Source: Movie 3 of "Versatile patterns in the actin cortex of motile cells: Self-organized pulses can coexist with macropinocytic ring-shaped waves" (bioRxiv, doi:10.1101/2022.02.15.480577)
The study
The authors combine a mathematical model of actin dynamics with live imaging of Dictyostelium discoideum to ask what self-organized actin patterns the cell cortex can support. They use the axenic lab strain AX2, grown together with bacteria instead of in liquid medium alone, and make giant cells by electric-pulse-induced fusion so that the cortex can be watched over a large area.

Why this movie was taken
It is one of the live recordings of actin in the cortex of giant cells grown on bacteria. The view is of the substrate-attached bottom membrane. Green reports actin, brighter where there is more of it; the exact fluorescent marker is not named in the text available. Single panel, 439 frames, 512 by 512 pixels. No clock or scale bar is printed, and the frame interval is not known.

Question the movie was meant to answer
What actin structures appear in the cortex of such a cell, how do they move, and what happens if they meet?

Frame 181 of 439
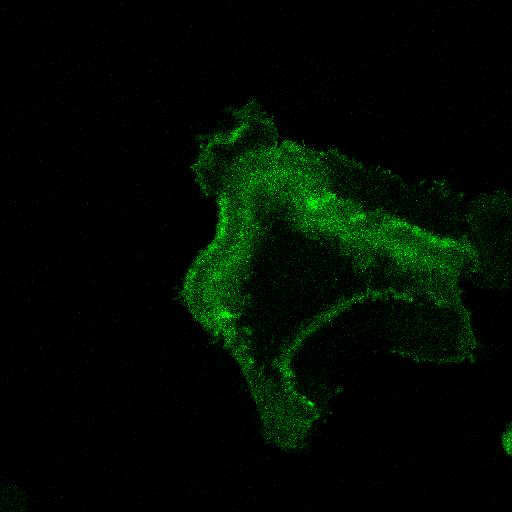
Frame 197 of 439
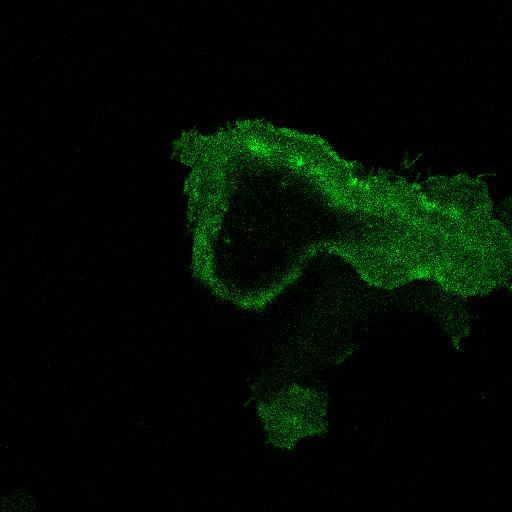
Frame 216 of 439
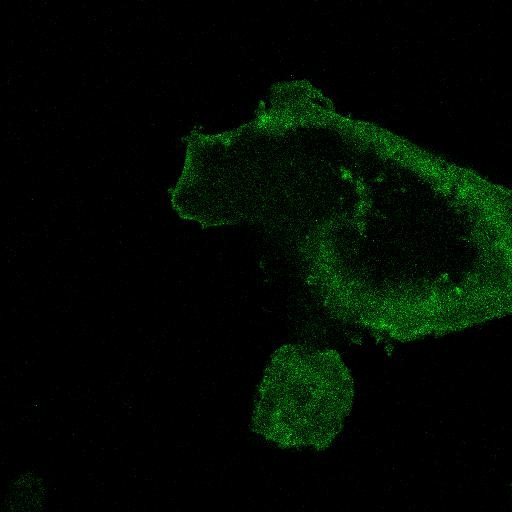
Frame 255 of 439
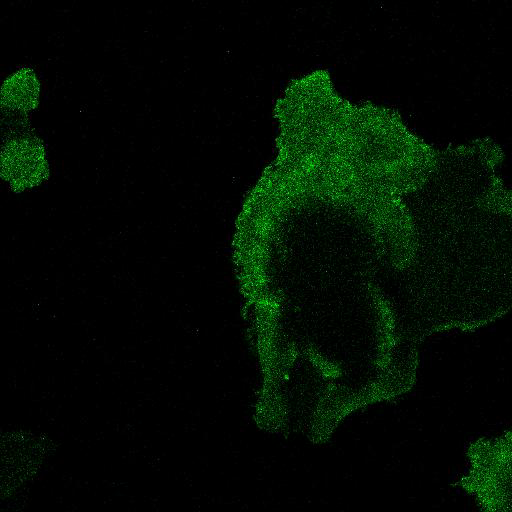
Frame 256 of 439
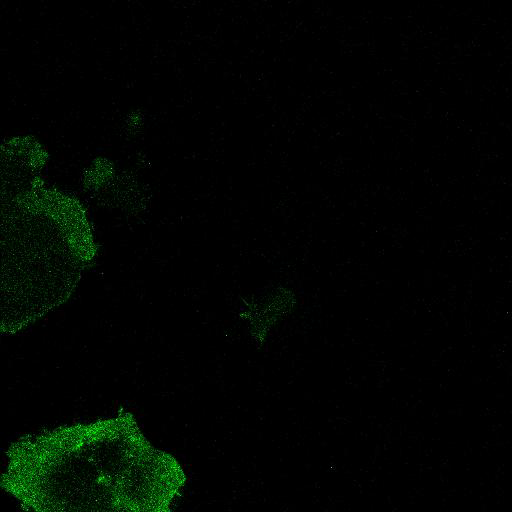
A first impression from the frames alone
Domain clearing seems to follow size or isolation rather than age. The rear lobe stays filled with actin in the sampled frames from 188 to 216 and opens a clear centre only after it has grown and joined the main band. The small knob also stays filled over frames 26-63. The two free domains go from filled at frame 38 to open-centred by about 63-65, and the larger one clears first. If shutdown were a local timer started by firing, the small old domains should have cleared at least as early. Inference: clearing may need a minimum area, for example because an inhibitor must build up or a shared factor must be depleted. Alternatively, the edge-associated state may simply fill a domain narrower than two band widths. Thickness or a rounded shape could confound the signal in the knob.

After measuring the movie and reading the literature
Actin patch centres emptied after the patches widened
In one giant amoeba, three actin patches that had been lit for very different times all began to empty at the centre when they reached about the same width, while one patch that only shrank stayed filled; width, growth and time since separation cannot yet be told apart as the cause.

Two limits come first. The decisive test, holding patch size fixed while time passes, cannot be run on this recording, and a clock started when a patch separates or regrows is not excluded: separation to first dimming took about 22, 21 and 26 frames in the three patches that opened.

Actin waves in these cells begin as filled patches and become rings or bands when the middle empties. In this one cell, 3 of 3 followed patches that opened first dimmed at an inscribed radius of 39-42 px. Their cores had been lit for about 60, 28-31 and 85 frames, so a clock from first firing is ruled out for them, although two of those times include an earlier edge band. The tethered knob shrank from 22 to 14 px and stayed filled.

The first reader's account of the rear lobe needs correcting. It stayed filled at 23-24 px, grew from frame 198, brightened, and lost 40% of its core signal by frame 216 while still isolated. Only the last drop followed merger at frames 224-228. Isolation is therefore not what kept it filled.

Elsewhere the support is one-sided. Small patches lit for at least 30 frames opened in 1 of 84 samples here, 0 of 44 in Movie2 and 0 of 32 in Movie1, with repeated samples from the same patches. But large filled patches were almost absent (3 samples, 2 opening, one event), and 4 of the 6 openings the census scored were in small patches. Pixel by pixel, clearing becomes two to three times likelier beyond 40 px from the edge and depends little on age here and in Movie2; Movie1 shows no advantage for distance. Distance at clearing is no less variable than duration in the two giant-cell movies, and more variable in Movie1.

The ordinary explanation is front-back spacing: bands measured cleanly are 50-65 px wide, so narrower patches look filled. It is imperfect. The small domain's ring was 24-46 px, and in moving bands the implied width shrinks as fronts slow, which looks more like timing. Renewed growth, with brightening about ten frames earlier in two of three patches, is a serious rival.

The paper shows the lobe in Fig. 3b without discussing it. Emptying at maximal expansion is already published (PMC3199247), as are patch-to-band breakup and an area-lifetime link (PMC8942472). What is left is a similar opening radius in three patches of one cell despite different on-times: a modest lead, cause untested.

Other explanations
1. Clock restarted by separation or renewed growth. For: about 22, 21 and 26 frames from separation to first dip; core brightening and growth about 10 frames before the dip in 2 of 3 (small, lobe); nearly timer-like on-times in moving bands. Against: growth-to-dip lag is about 18 frames in the large domain; the knob stays filled for at least 34 frames; the lobe pauses near 40 for about 14 frames. Not separable from width here. About 0.3.
2. Minimum area through inhibitor build-up or factor depletion: not tested, since area and radius co-vary; no inhibitor reporter. About 0.1.
3. Cell-wide change of state. For: small and large domains open within about 4 frames of each other. Against: the lobe opens at its own time and the knob stays filled. About 0.05.
4. Isolation delays clearing: came out against; the lobe dims while isolated and two free domains clear alone. Merger may help the last step. Below 0.05.
5. Fixed clock from first firing: came out against for the three domains, though the small domain's and lobe's on-times include earlier edge-band occupancy.
6. Thickness or focus: no volume marker, so cannot be tested. Unlikely for the textured, flat lobe; open for the knob.

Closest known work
Nearest: PMC3199247 (opened at passages). Circular actin waves; at maximal expansion the central area is largely depleted of actin (toroid). Same: the centre empties when the patch is widest. Differs: normal-size cells recovering from latrunculin; no comparison of radius with age in the passages read. Left as new: 3 domains in one giant cell first dimming at R 39-42 px despite on-times of about 28-85 frames.
PMC8942472 (opened at passages): giant cells; small patch breaks into bands; minimum wave area rises with duration on ridges, ascribed to an excitable system with inhibitor. Same: patch-to-band, area-lifetime link. Differs: no centre opening measured.
PMC7616836, PMC7614961 (opened at passages): stalled PIP3 domains of nearly constant area. Same: stalled domains. Differs: cup closure.
PMC2851664 (opened at passages): circular waves, bistable v excitable. PMC2907310 and PMC3669376: abstracts only.

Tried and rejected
First tracks used too low a threshold or a wrong seed; redone. Automatic hole detection gave 21 events in main and 10 in Movie2 with distance to front 6-69 px and age 9-122 frames, mostly wave backs or internal edges: no constant radius or age appears in it; not used as evidence for size. First census excluded nearly all patches and crashed on Movie1; replaced by a check, which has 6 scored openings, 4 of them at R<36, and misses the three key domains. Tracks of the f344-396 patches failed through merging, so the best further test of the rule in this movie is missing. Fixed-width law for moving bands: not supported. Tests not possible here: fixed-size confinement, PIP3 or inhibitor reporter, volume marker.

